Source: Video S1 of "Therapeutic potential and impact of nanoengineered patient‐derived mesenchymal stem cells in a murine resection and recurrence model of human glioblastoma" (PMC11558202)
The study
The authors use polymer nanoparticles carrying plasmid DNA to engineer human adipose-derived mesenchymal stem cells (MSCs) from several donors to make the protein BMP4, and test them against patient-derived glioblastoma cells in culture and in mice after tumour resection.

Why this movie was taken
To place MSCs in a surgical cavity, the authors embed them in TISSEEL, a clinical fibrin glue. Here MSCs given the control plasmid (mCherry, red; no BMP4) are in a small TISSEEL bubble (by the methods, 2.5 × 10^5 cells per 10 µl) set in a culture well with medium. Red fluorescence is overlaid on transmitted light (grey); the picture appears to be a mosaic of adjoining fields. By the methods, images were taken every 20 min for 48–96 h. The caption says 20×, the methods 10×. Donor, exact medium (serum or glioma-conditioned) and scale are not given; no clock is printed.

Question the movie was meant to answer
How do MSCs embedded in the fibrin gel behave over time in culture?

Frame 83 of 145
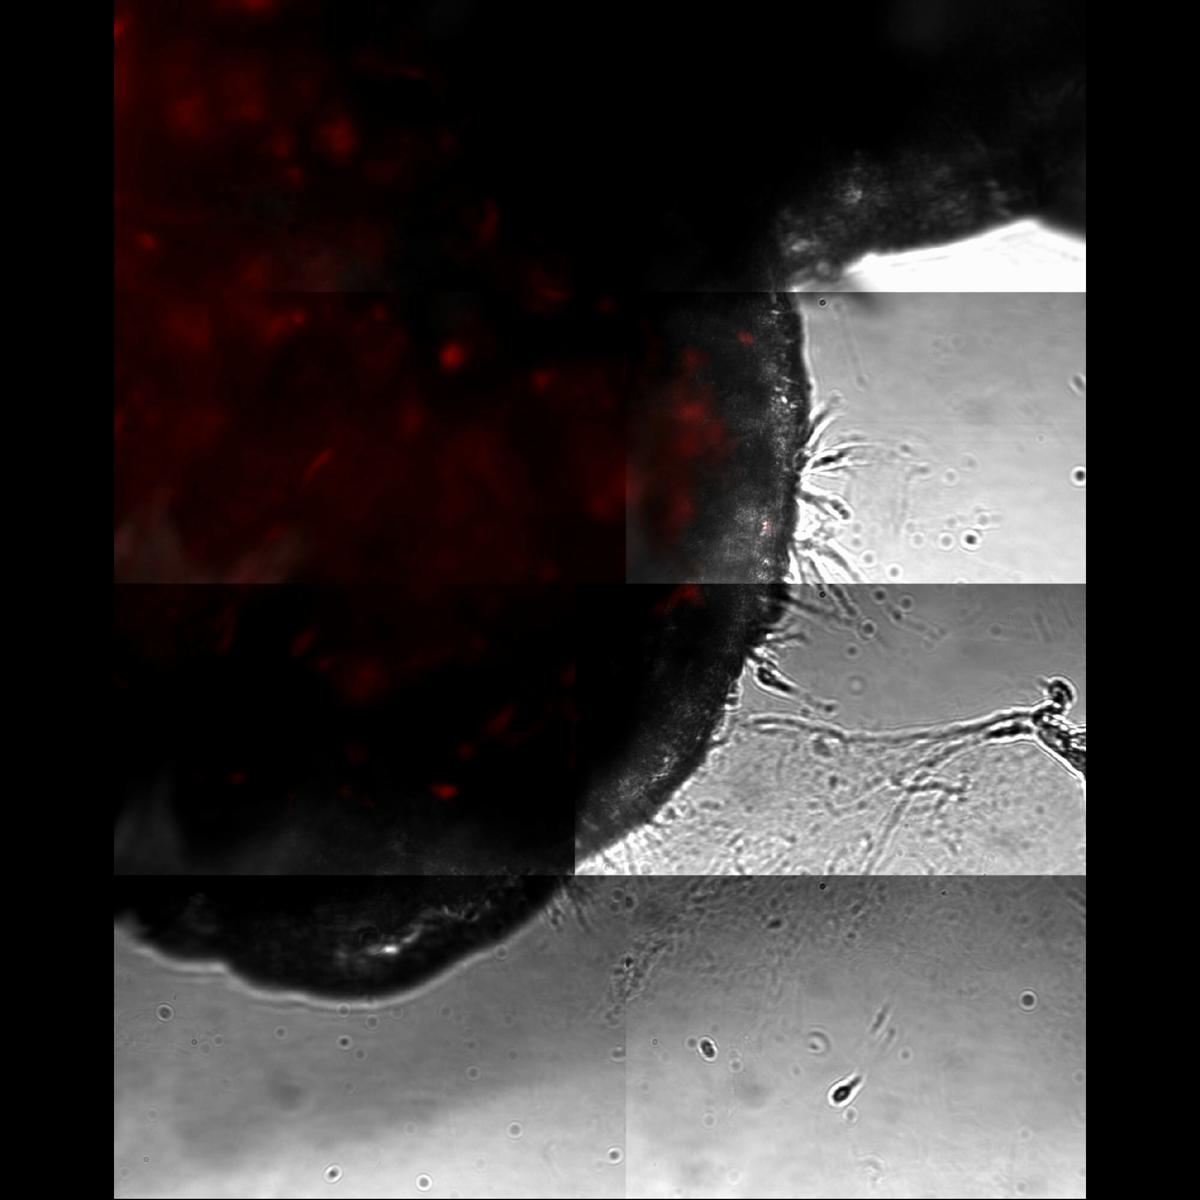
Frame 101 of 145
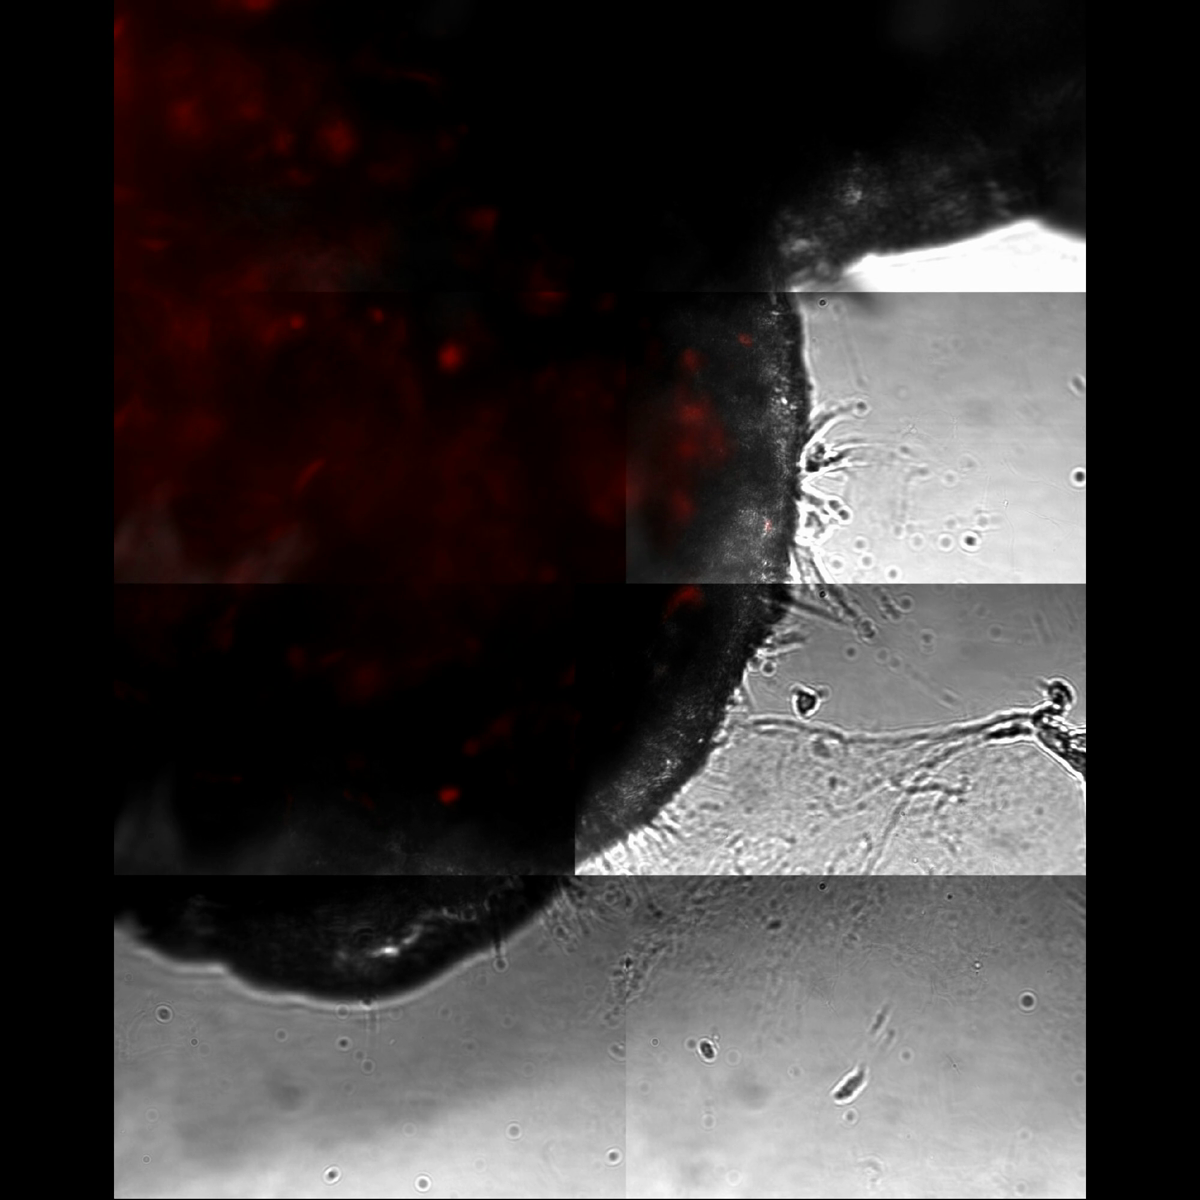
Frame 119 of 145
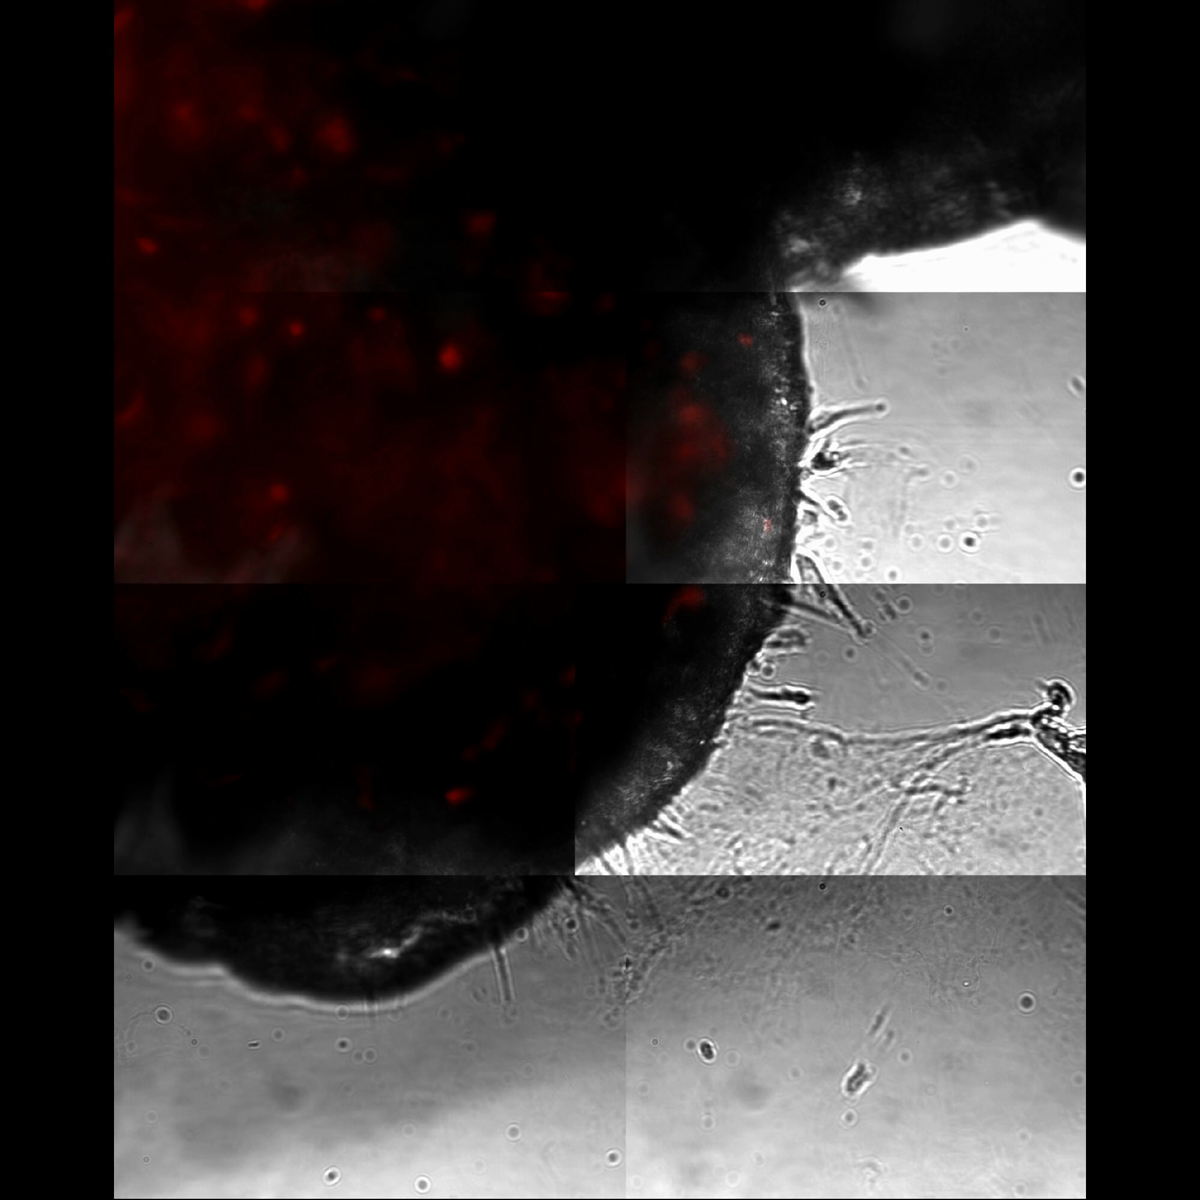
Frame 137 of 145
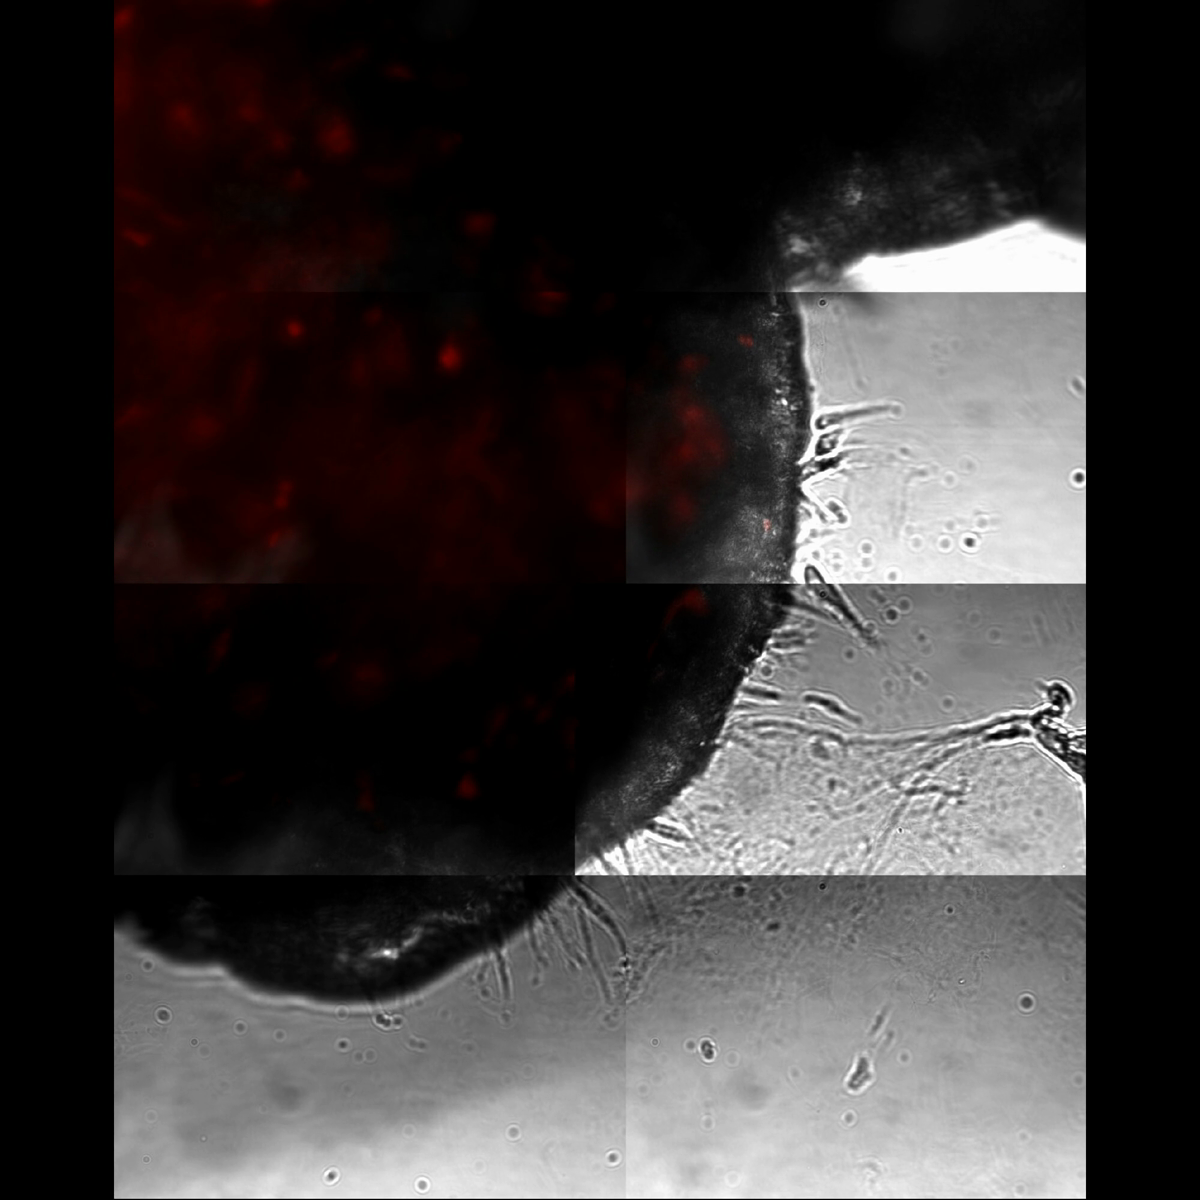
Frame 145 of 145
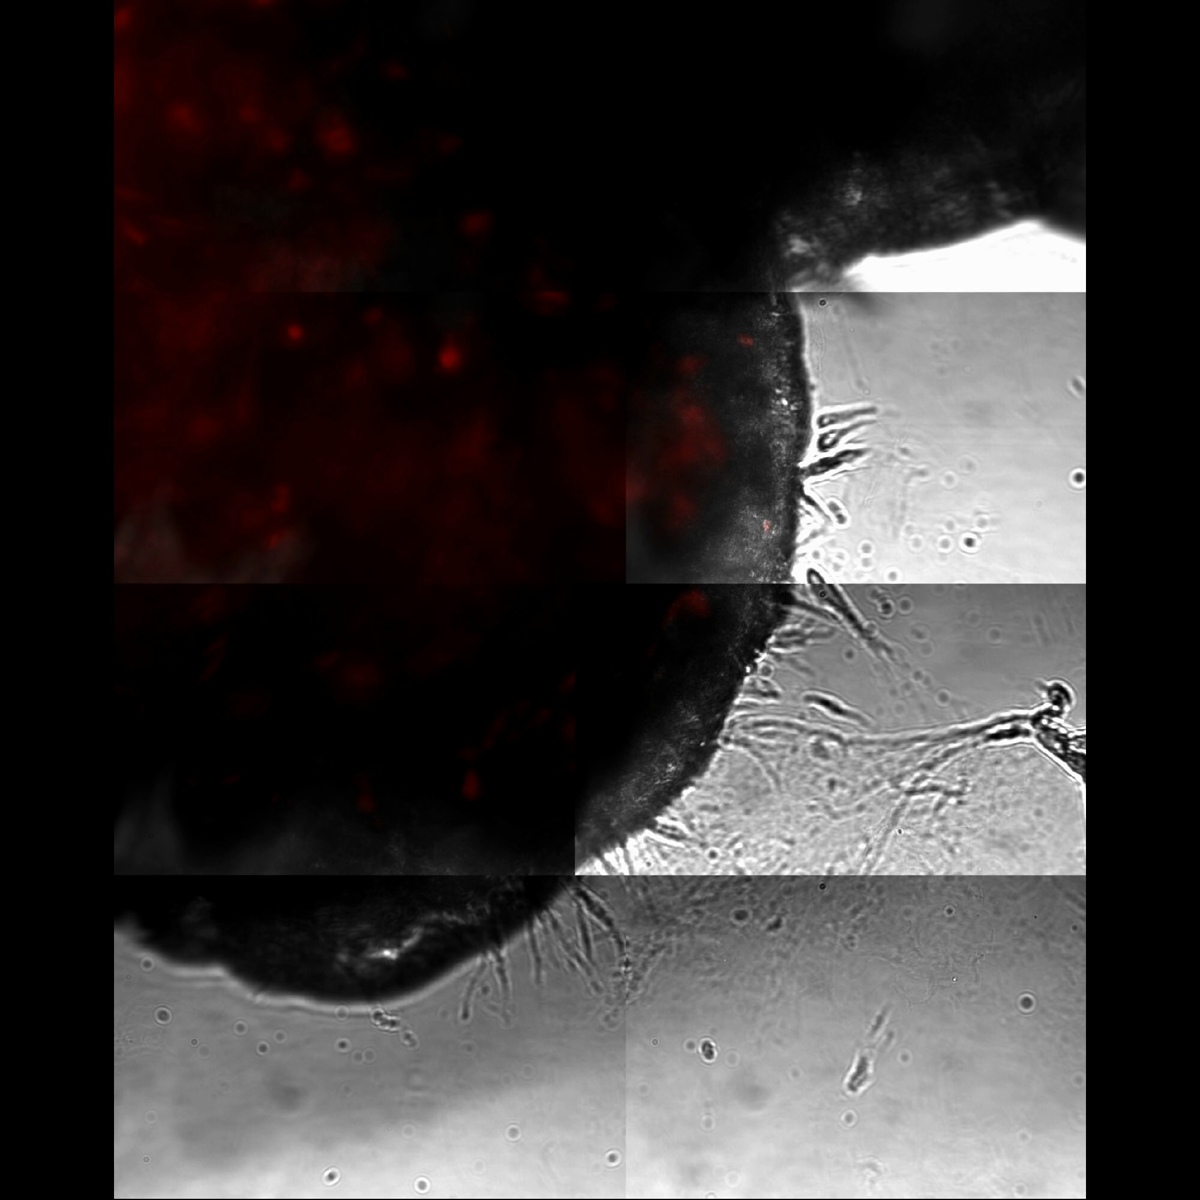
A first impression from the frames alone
The freed cell rounds, becomes two-lobed, reaches back to the clot, then separates into two pieces. Seen: after freeing itself the cell rounds, shows a cleft, draws together again, stretches back to the rim and then parts into an inner segment and an outer body of similar projected area. The outer body becomes a spindle pointing away. Established: dividing adherent cells round up and pinch, but daughters normally stay separate unless cytokinesis fails or a bridge persists. Inference: this could be delayed or failed cytokinesis later completed by traction, two cells that left along one path and overlapped, or a cell torn between fibrin and floor. The order cleft, re-merging, stretching, separation is not a textbook division.

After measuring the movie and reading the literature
Escaped stem cell rounds up and probably divides
One stem cell that crawled out of a fibrin glue drop rounded up, became lobed and later parted into two bodies of similar visible size, an event the source paper already shows and labels as division, although no nuclei can be seen to prove it.

This rests on one cell in one movie, and the deciding tests cannot be run here: there is no DNA or membrane label, and no red is displayed in this cell. Mitosis, nuclear content and the moment of membrane cutting are therefore inferred.

What is seen: a mesenchymal stem cell leaves the fibrin clot as a single spindle between frames 79 and 94 and rounds up by 96-99. A notch appears at 102-103, the body is lobed and irregular to 108, and two lobes are plainest at 109-110. At 114-115 the outline is as compact as in the round stage. The body then stretches to the rim and parts at 122-123; the gap is still open at frame 135, and two objects persist in 23 of 23 frames from 123 to 145. The first reader's order is thus there, though rounding starts before its window. "Draws together again" is true of the outline only: transmitted light cannot tell a regressed furrow from one daughter lying over the other.

What speaks against a simple division: thresholding finds one object, not two, in 9 of 9 lobed frames, and no constriction shows along the axis until frame 122. Visible sizes of the pieces are similar (median difference 7-12%), but the inner piece is cut off at the box and rim and summed area falls later, so size is weak support. Another floor cell rounds and stays one object in 32 of 32 sampled frames: rounding alone proves nothing. The two-cell rival is weakened, not excluded: a neighbouring process touched the cell at 81-86 before shrinking to beads at the rim.

I still favour division with late visible separation, at about 65%. Nominal timing is about 2.3 h from rounding to notch and 6.7 h from notch to parting. Mitotic human fibroblasts held in suspension and replated stay joined 6-9 h until tension breaks the bridge; human marrow MSCs in a similar test mostly separated within an hour, which fits less well. That this cell was poorly attached is my inference.

The paper already has the event. Figure 5e boxes this cell and the caption says the cells "divide"; the text skips that panel. Panel D, offered as escape, already shows two pieces. Figure 6 and the supplement passages searched add nothing on this cell. What remains is a few intermediate shapes in one cell. Interest is low.

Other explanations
1. Furrow regression, then separation by traction (cytofission), about 12%. For: closed compact outline at 114-115 and no constriction before 122. Against: one daughter lying over the other would look the same; no nuclei visible.

2. Two cells left along one path, overlapped, then parted, about 15%. For: a second process lay beside the escaping cell at 72-86 and touched it at 81-86. Against: it shrank to beads that stayed at the rim, and 11 of 11 frames 92-102 show one object. One object does not prove one nucleus.

3. A cell torn between fibrin and floor, one piece without a nucleus, about 6%. For: stretched to about 90 px just before parting; the inner piece then changes little and shrinks in visible area (307 to 262 px, frames 123-137). Against: similar visible sizes, and the outer piece keeps changing shape and extending.

4. Mosaic, drift or repeated-frame artefact, under 1%.

Remainder: other. Rounding alone is not specific: one floor cell is round at about 51-57 (eccentricity 0.25-0.52, solidity 0.96-0.98) and stays one object in 32 of 32 frames sampled from 37 to 99.

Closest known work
Nearest: PMC11558202 (the source; passages and Figure 5 opened): same cell, same event, called division. Left as extra: rounding, notch, closed outline and timing, in one cell.

PMC6702736 (passages opened), nearest for the delay: isolated mitotic human BJ fibroblasts held in suspension stay bi-lobed; replated, they stay joined 6-9 h until tension breaks the bridge (cytofission). Same: two lobes, delay, parting by spreading. Differs: cell type, enforced suspension, molecular labels.

PMC12191188 (passages opened): marrow MSCs after 4 h in suspension; about 61% of human and 75% of mouse cells separate within 30-60 min of re-adhesion, a minority binucleate. Same: MSCs. Differs: marrow, nocodazole, much faster; this speaks against a simple match.

PMC9730121 (review, passages): daughters pull on the bridge while respreading; high tension delays abscission.
PMC10553821 (passages): skin mesenchymal daughters separate rapidly, often pause, then migrate.
PMC4274116 (passages): near-equal halves are usual; one example shows 50 min from furrow to separation.
PMC6164849 (passages): hMSC outgrowth in fibrin; no single-cell division in the passages read.
PMC6447157 (passages): BMSC divisions followed by time-lapse on plastic; no delayed separation in the passages read.

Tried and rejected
- Repeated frames, drift, tile seam as cause: rejected.
- mCherry as lineage mark: unusable, no red displayed in the cell box.
- Two cells from the start: neighbouring process followed over 72-91; it ends as beads at the rim. Made less likely, not excluded.
- Splitting the lobed stage into two objects by threshold: failed in 9 of 9 frames at 3 thresholds. The same measure does find two objects in 23 of 23 frames after parting.
- Equal area and conserved area as proof of division: dropped. Inner piece is cut off by the box and rim, and the summed area falls with time.
- Second example: a dark body at the rim (about x 815, y 455) becomes two bodies over 130-136, but among overlapping cells; not counted.
- Scale in micrometres was not derived.

